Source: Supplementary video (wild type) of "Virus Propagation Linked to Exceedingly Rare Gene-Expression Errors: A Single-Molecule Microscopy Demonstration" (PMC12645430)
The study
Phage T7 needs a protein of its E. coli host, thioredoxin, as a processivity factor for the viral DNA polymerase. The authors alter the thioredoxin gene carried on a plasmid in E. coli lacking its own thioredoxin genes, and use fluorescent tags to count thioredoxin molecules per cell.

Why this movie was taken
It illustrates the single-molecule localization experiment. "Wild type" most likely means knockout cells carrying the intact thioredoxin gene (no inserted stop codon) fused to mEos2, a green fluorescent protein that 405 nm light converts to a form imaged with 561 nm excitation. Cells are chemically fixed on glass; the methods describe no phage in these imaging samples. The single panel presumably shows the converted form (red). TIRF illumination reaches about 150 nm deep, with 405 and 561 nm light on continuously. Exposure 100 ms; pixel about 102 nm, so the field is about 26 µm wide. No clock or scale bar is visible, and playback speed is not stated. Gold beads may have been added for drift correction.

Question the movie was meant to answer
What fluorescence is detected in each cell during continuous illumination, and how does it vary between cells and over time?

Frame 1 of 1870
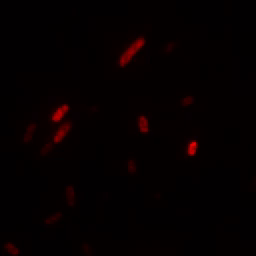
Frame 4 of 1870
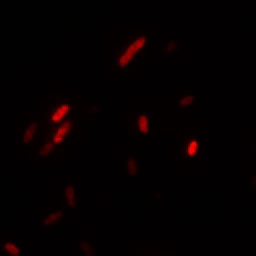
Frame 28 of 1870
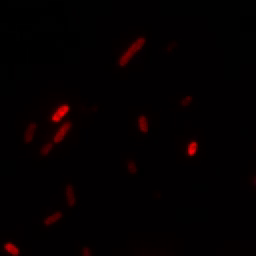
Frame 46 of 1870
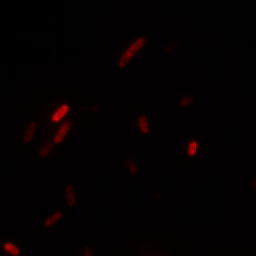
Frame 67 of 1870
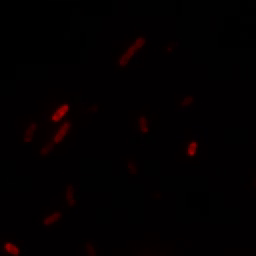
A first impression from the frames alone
Two persistent point sources seem to sit on very faint cell-like bodies rather than on bare glass. In the earliest frames a weak oval glow lies where the source beside the long rod later appears. In frames 15 to 45 a weak elongated haze extends from the source beside the upper neighbour toward that rod. As the haze bleaches, a compact point remains. The notes favour loose gold beads, but a bead has no reason to lie in or at the end of a cell-shaped haze. Inference: these may be nearly dark cells carrying a long-lived compact body, such as aggregated thioredoxin-mEos2 (mEos2 is known to self-associate), an autofluorescent inclusion or a dead-cell remnant. A bead stuck to a cell remains possible. If the bodies are cellular, a cell with almost no diffuse fusion but one focus would distort per-cell counts.

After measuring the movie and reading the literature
Bead-like dots beside two very dim cells
Two of three bright dots that never bleach lie beside faint patches that brighten and bleach like the neighbouring bacteria; the dots are most likely the gold marker beads the authors added rather than protein clumps in the dim cells, but no bright-field image of this field exists to prove it.

What cannot be settled comes first: there is no bright-field, green-channel or bead-only image of this field, so whether the two dots are beads on cells or bodies inside cells cannot be tested directly. I tried to place this movie in Fig 3C and failed, although the same method found the knockout field in Fig 4C at once.

The movie shows fixed bacteria whose red thioredoxin-mEos2 signal appears and then bleaches more than 100-fold. Three compact points outlast every cell. Two of the three have a faint body beside them. At the long rod the body is clear: an oval of about 0.9 x 0.6 um, near the size of the smallest clear cell, 0.6 um from the point and absent on the other side. It brightens between frames 1 and 5-13 and then bleaches. At the upper rod the body is weaker; it has its own maximum but lies in the rod's glow. The knockout cells I traced, which have no mEos2, fall from the first frame instead. I infer small, weakly labelled or partly out-of-plane cells. The decay rates differ from ordinary cells in both directions, so this is not a precise match.

The points do not bleach, in 3 of 3 cases, and one of them stands alone. An mEos2 aggregate should fade with its neighbours. In the knockout field, each of the four compact sources I listed lies within about 4 pixels of a dark speck in the transmitted-light image of Fig 4C, and gold beads were added after fixation. That match was made by eye, and one of these four fades late. Gold can emit steadily with blinking bursts, though the study I read used particles on a metal mirror.

Some measurements pull the other way. Unmixing the point from the haze shows the point at the upper rod nearly doubling after frame 60, unlike a simple constant scatterer. Supplementary Fig S6 shows a fixed thioredoxin-eGFP cell with a bright pole. These keep an aggregate possible, at about 7%.

The neighbouring positions need no special cause: about a fifth of the field is as close to some cell, giving a probability of 0.11-0.13 for at least two of three. The paper reports variable counts and plots a low-count class. For this field only, the first reader's haze is real at one point and likely at the other; the suggestion of compact bodies inside nearly dark cells is not shown. A bead touching a segmented dim cell could add false events, but whether that occurred is untested.

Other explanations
1. Thioredoxin-mEos2 aggregate in a nearly dark cell, about 7%. For: point at the end of A's oval; B's point rises early; Fig S6 cell has a bright pole. Against: 3 of 3 points show no bleaching over 1870 frames while cells lose >100-fold; C has no body; A's point shows no rise.
2. Autofluorescent inclusion or dead-cell remnant, about 12%. For: could be long-lived and sit in a dim body; pale cell-like objects are seen in Figs 3C and 4C. Against: the 3 knockout cells traced drop quickly; knockout compact sources coincide with dark specks. Not excluded without bright field.
3. Other causes of the point (dust, mixed sources), about 6%.
Separately, for the haze: halo or compression artefact, about 5% for A (one-sided, decays independently of the point) and about 25% for B (inside the bright rod's glow and macroblocks, although it has its own maximum).
Flashes: bead emission or residual mEos2 is undecided; A and B flash more than C.

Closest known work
Nearest opened: PMC12645430, the source paper. Same: beads, scattering, low-count cells. Left as new: only that 2 of 3 bead-like points here adjoin dim bodies, which chance could give.
PMC8139969 (opened, passages): gold nanojunctions with ~80 nm particles emit a stable baseline plus blinking. Differs: particle over a metal mirror, not isolated on glass or cells.
PMC12002091 (opened, passages): oligomerising tags make foci in E. coli ClpP fusions. Differs: no unbleachable points; mEos2 not mentioned in the passages read.
PMC8978553 (opened, passages): cites fiducial markers for drift correction; general practice only.
PMC6147132 and PMC4123723 (search openings only, not opened): damaged proteins in minicells; aggregates at poles.

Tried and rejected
Halo/codec origin of A's haze: rejected by mirror and perpendicular controls and unmixing; not fully rejected for B. Association of points with cells: P 0.11-0.13, not convincing. Registration of this movie to Fig 3C, and of si_003 to Fig 4C ochre: no match, with the knockout as positive control and a cross-field negative control at 0.71. Drift: centroids steady to about 1 px after the haze bleaches. Saturation: none at A-C; the main knockout and ochre points are saturated, so their constancy is uninformative. Brightness across movies: not comparable because display scaling differs. My earlier statement that three knockout sources are all persistent was wrong: (170,220) fades.

